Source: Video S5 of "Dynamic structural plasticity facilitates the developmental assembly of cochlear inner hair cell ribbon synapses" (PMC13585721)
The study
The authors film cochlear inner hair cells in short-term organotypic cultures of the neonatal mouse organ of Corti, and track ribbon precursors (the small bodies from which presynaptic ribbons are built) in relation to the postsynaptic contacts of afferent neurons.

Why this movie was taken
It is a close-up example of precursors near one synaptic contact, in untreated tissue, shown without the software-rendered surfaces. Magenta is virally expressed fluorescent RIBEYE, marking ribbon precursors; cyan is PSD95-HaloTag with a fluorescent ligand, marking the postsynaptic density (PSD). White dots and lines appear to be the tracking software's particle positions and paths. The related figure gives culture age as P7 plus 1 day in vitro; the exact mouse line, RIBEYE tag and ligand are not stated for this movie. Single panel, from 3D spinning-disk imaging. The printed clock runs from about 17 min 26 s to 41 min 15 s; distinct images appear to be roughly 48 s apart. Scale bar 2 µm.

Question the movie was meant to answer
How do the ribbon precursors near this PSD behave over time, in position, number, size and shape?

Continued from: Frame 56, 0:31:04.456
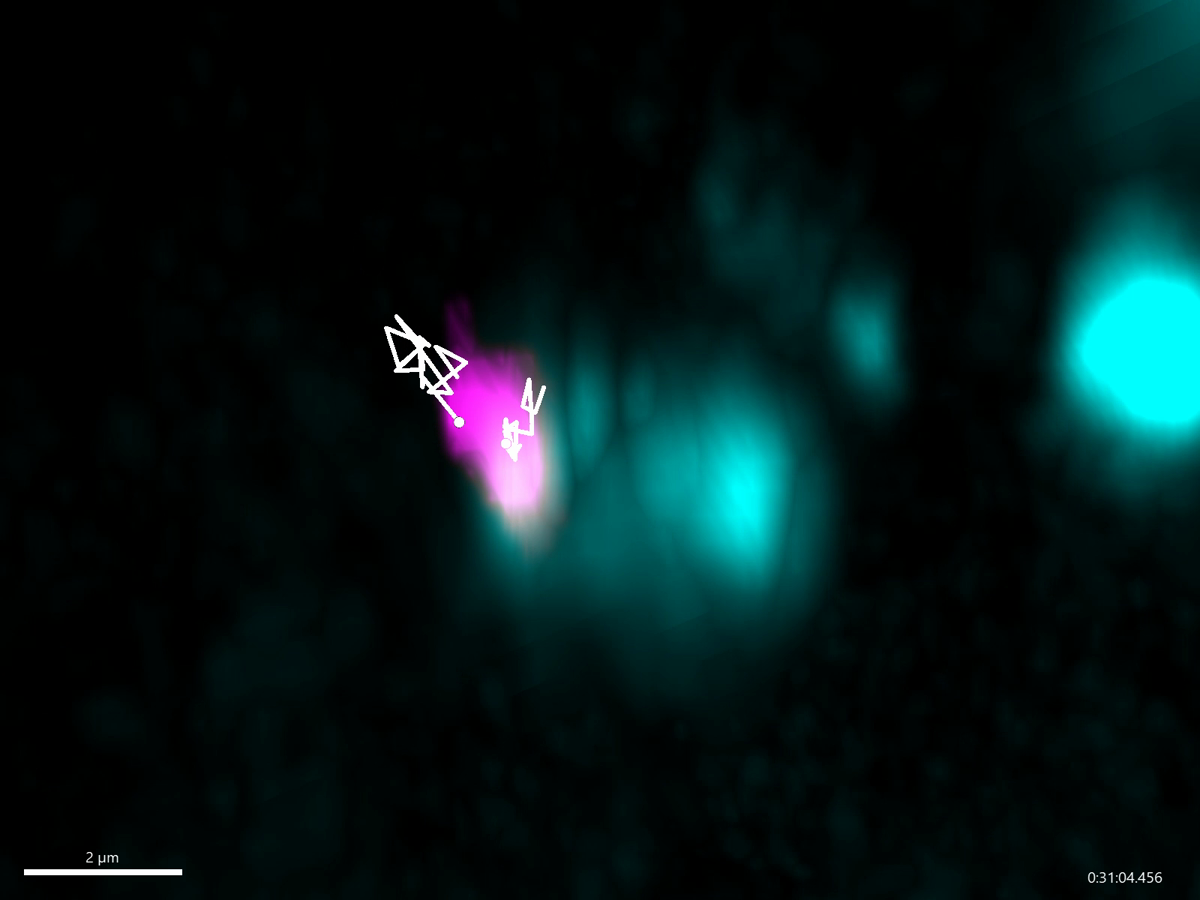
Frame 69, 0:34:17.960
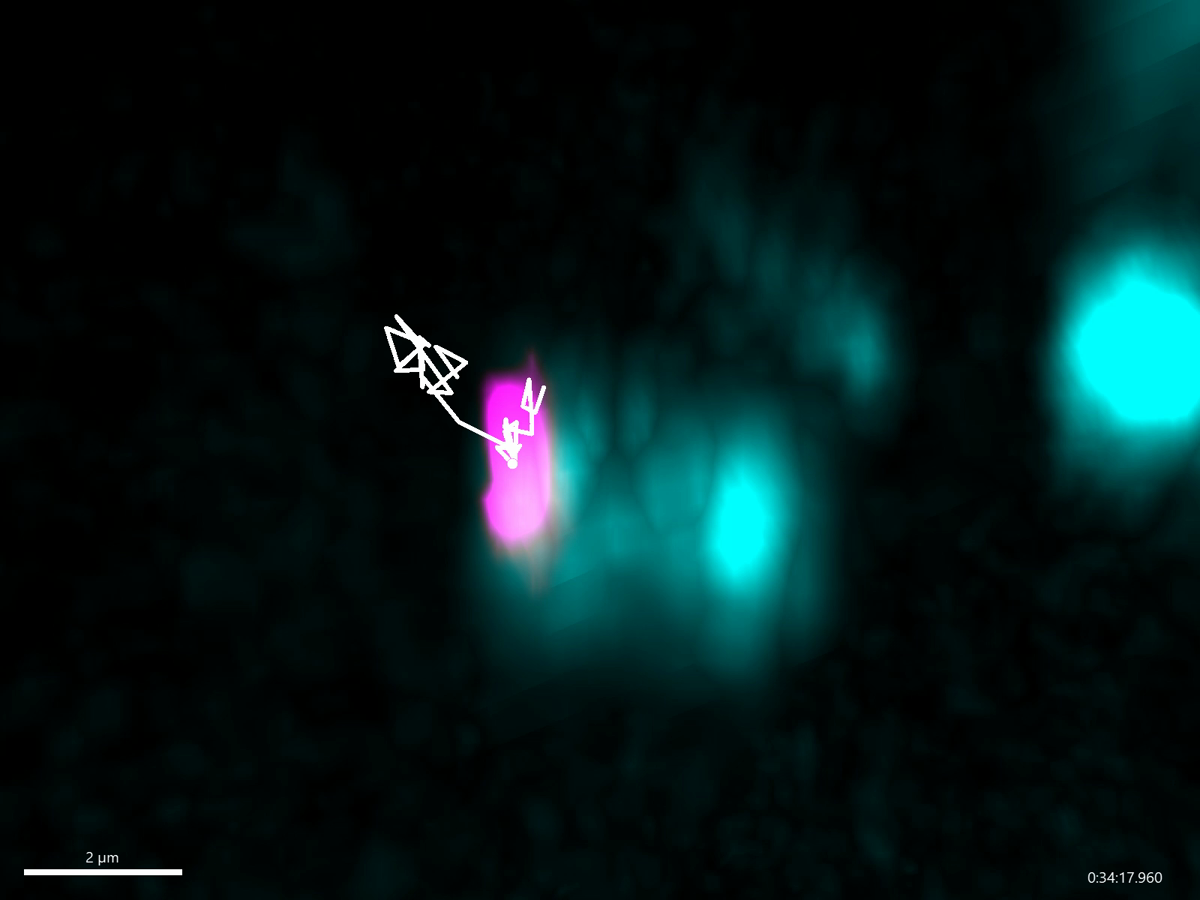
The outer precursor has now joined its anchored-looking neighbour at the edge of the PSD95 signal, and this fourth encounter is the first that lasts. By 31:49 the two tracks converge onto one position and the broad, oblique mass becomes a single, narrower RIBEYE body. It remains one body through 34:18, about two and a half minutes, whereas the first merged signal had come apart by the next image.

The outer track covers the last 0.65 µm while the shared position stays close to the inner precursor's old site. The joined body's RIBEYE area, about 2.2–2.7 µm² in this view, is larger than either precursor was alone and about the sum of the two shortly before, so the outer body's material has probably been added and not lost from view. Fusion therefore probably occurred at the anchored body, held together by RIBEYE self-association, which is thought to build precursors in the first place (PMC11042220).

The body is long along the blurred axis, and a notch on its outer side comes and goes, present at 32:34 and 34:18 but not at 33:18. Incomplete coalescence or two bodies aligned along that axis could look like this, so sustained fusion is likely but not proven. It shifts only slightly and continues to border PSD95, consistent with retention at the active zone.

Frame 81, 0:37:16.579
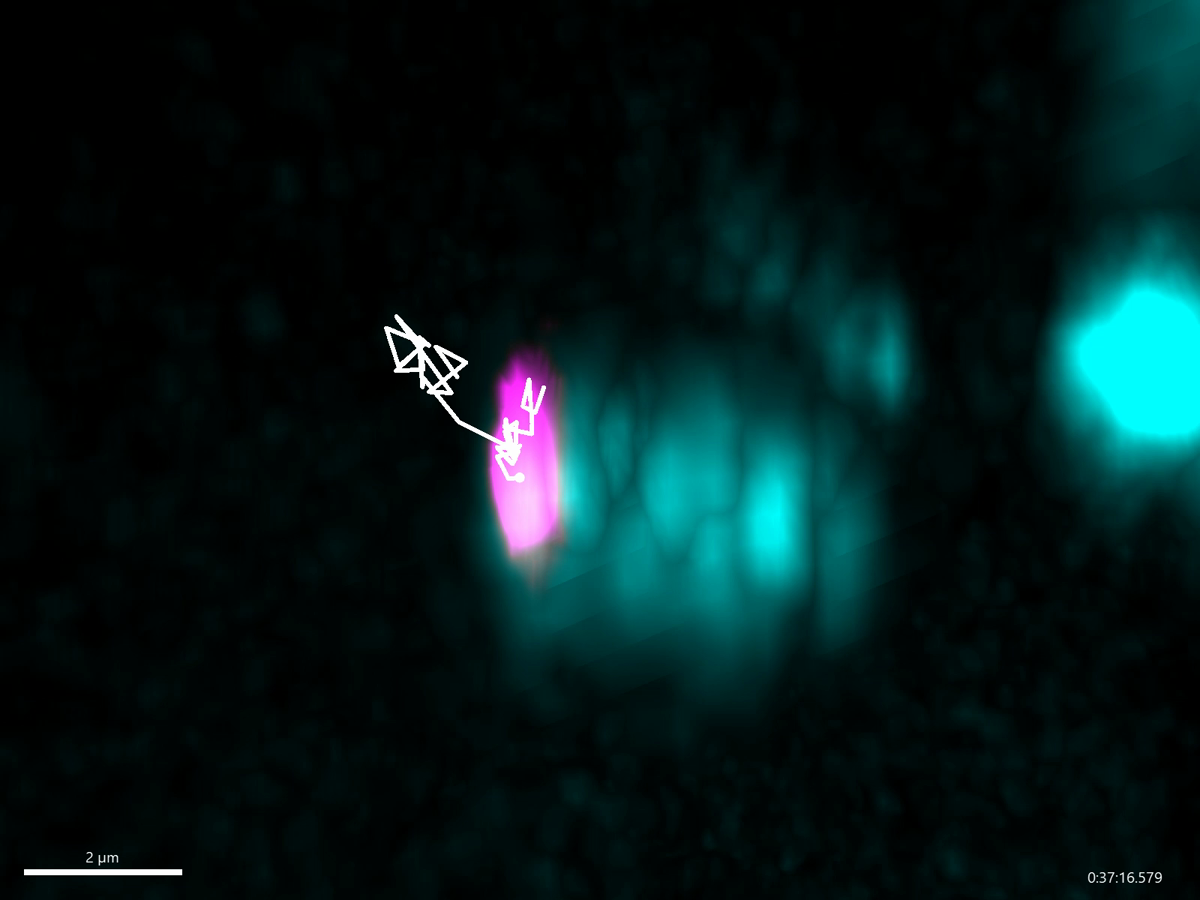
The merged RIBEYE body stays together beside the PSD95 signal, now for more than five minutes, far longer than any earlier encounter. Zebrafish work counted a merger as fusion when two bodies stayed unresolvable for at least five minutes or to the end of the recording (PMC12286606), and this pair now meets that standard. Its outline is less decisive: the outer notch fades at 35:03, but a shallower shoulder shows on that flank at 35:47 and 37:17, so two bodies stacked along the blurred axis could still look like one. It remains about 2.5 µm long on that axis and has not become compact.

The tracked position wanders by only about 0.2–0.3 µm per step, without the micrometre-scale excursions the outer precursor made when it was separate. Joining the anchored-looking body has probably ended that mobility. A PSD95 patch keeps bordering the merged body, consistent with retention at the active zone. The other PSD95 patches vary in brightness and outline, and a dim extra patch can be made out from 36:32 at the margin farthest from the RIBEYE body; it is too faint and recent to separate postsynaptic rearrangement from a focus change.

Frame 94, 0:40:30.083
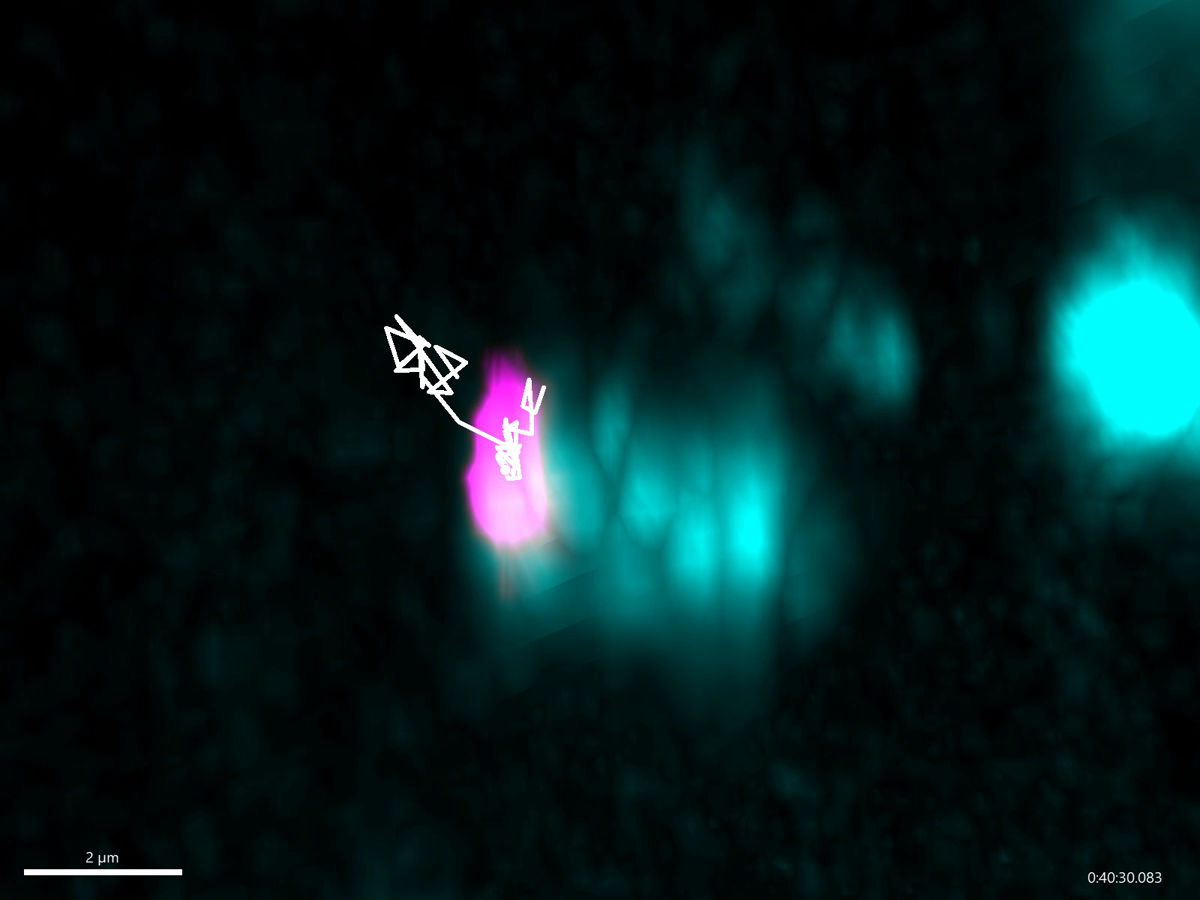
The joined RIBEYE body remains a single unit at the edge of the PSD95 signal, now nearly nine minutes after the two tracks converged, so fusion at the anchored site remains the best reading. It makes no outward excursion: its tracked position stays within a few tenths of a micrometre. In the last step the body and the brightest PSD95 patch both shift about 0.2 µm the same way, as expected if the precursor is held at the active zone, though tissue drift alone could produce this.

The body has not settled into a compact ribbon. A thin tail along the blurred axis is longest at about 39:00 and has shrunk by 40:30, with no fragment released, so it is probably blur rather than budding. The body ends about 2.5 µm long but uneven, broader at one end, and its outline keeps changing. Its persistence as one body is therefore stronger evidence for fusion than its shape, and two closely stacked precursors are still not excluded.

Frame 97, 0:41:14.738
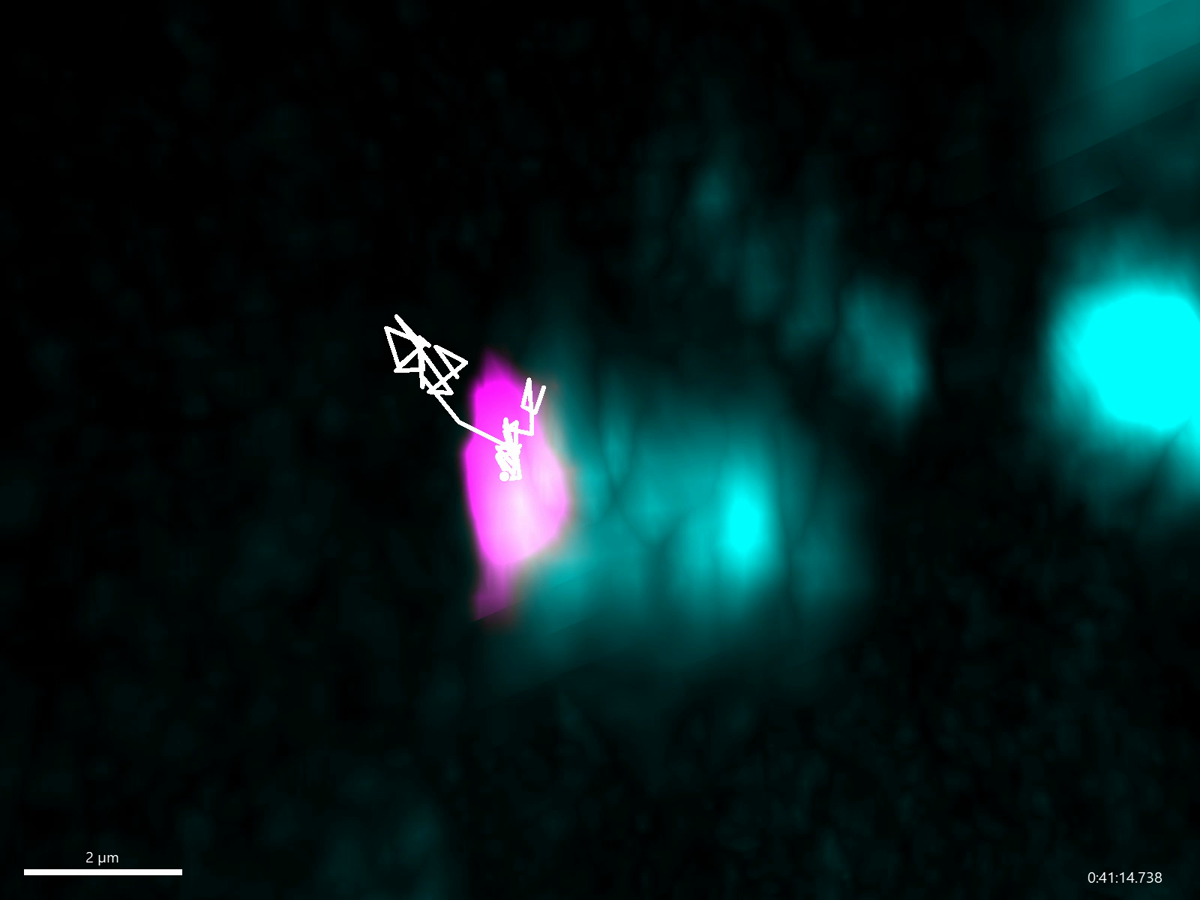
The two precursors end the movie as one RIBEYE body held beside the PSD95 signal, about nine minutes after their tracks converged, and its tracked position moves by less than about 0.1 µm in this last step. Contact was therefore reversible three times before the fourth encounter lasted, which fits a mobile precursor being captured by one already held at the active zone.

The body's widest part grows from about 1.1 to 1.3 µm, almost entirely on the side facing the PSD, its tail lengthens again, and its area in this view rises by about a third. No other precursor joins it, so rapid growth is unlikely. In the study's companion movie of a single, continuously synaptic precursor, area also changes by up to a quarter between images, so a focus change or rotation is likelier here, though two stacked bodies shifting against each other would also fit. Compaction into a mature ribbon is not seen, and overlapping signals cannot fully prove fusion.

Several PSD95 patches dim while the brightest stays in place. A single step of dimming, with earlier fluctuations similar, does not show the postsynaptic density remodelling.

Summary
Inner hair cells build presynaptic ribbons from RIBEYE-rich precursors that, in other work, move partly and slowly along microtubules and both fuse and split (PMC11042220). Here two precursors lay beside one PSD95-marked contact at 17:26. The inner one bordered the PSD95 signal throughout, as if held at the active zone. The outer one wandered nearby, probably under a loose tether, alternating motor pulls or confined diffusion.

Their RIBEYE signals met around 19:55, 21:24 and 27:06, and each time they separated within about a minute. Between encounters the outer body retreated as far as 2.0 µm from its neighbour (22:23) without escaping. A fourth approach at 31:04 lasted: the tracks converged by 31:49, near the inner precursor's site, and one body remained until 41:15. Its position then varied by only a few tenths of a micrometre. The likeliest reading, also the authors' own, is that a mobile precursor was captured by, and fused with, an anchored one. RIBEYE self-association could hold them together.

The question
The movie answers partly. Position is clear: the inner precursor stays beside PSD95, moving about 1.2 µm overall while the PSD95 patch farthest from it shifts about 0.9 µm the same way, so much of this is probably shared drift; the outer one makes repeated excursions (22:23, 27:51), then joins it. Number falls from two (17:26) to one (31:49 to 41:15), although overlap in this view cannot exclude two closely stacked bodies. The joined body is broader and longer than either precursor had been at 17:26, and its area is about the sum of the two just before they joined, but volume cannot be measured here. Shape stays elongated and irregular, partly through axial blur, and no compact ribbon is resolved. PSD95 next to the precursors starts as the brightest patch and is overtaken by the farthest one from about 24:00; focus and display saturation could explain this as well as postsynaptic change.

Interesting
1. Three encounters reversed before one lasted, and the surface-rendered version, which starts earlier, shows the signals already joined at 16:38, before this movie begins. Contact alone may therefore not commit precursors to fusion; alignment, surface proteins or dwell time could matter. I am moderately sure of the reversals, less of physical contact. Another movie of the study shows a body splitting at an active zone, so even the nine-minute union need not be final. Faster super-resolution imaging with photoconverted RIBEYE would test exchange, which within a single zebrafish ribbon takes about a minute but between ribbons takes hours (PMC5547071).

2. The outer body lost its mobility on joining the inner one, suggesting that an anchored precursor captures free ones. The joined body's steps of about 0.2 µm resemble those of the single, continuously synaptic precursor in a companion movie. I am fairly sure of the mobility change but not of its cause, from one pair. Nocodazole is known to slow precursors and to reduce both fusions and fissions across whole hair cells (PMC11042220); whether it stops excursions like these beside one PSD, and whether loss of the anchor protein Bassoon prevents capture, would be the sharper tests, tracking many pairs relative to PSD95 drift.

3. The joined body had not visibly compacted nine minutes later, which could mean slow, gel-like rearrangement rather than liquid-like rounding. I am unsure, because the single precursor in the companion movie is also about 2–3 µm long on this axis, so blur may set most of the length. FRAP of RIBEYE, longer filming and correlative electron microscopy could separate these.

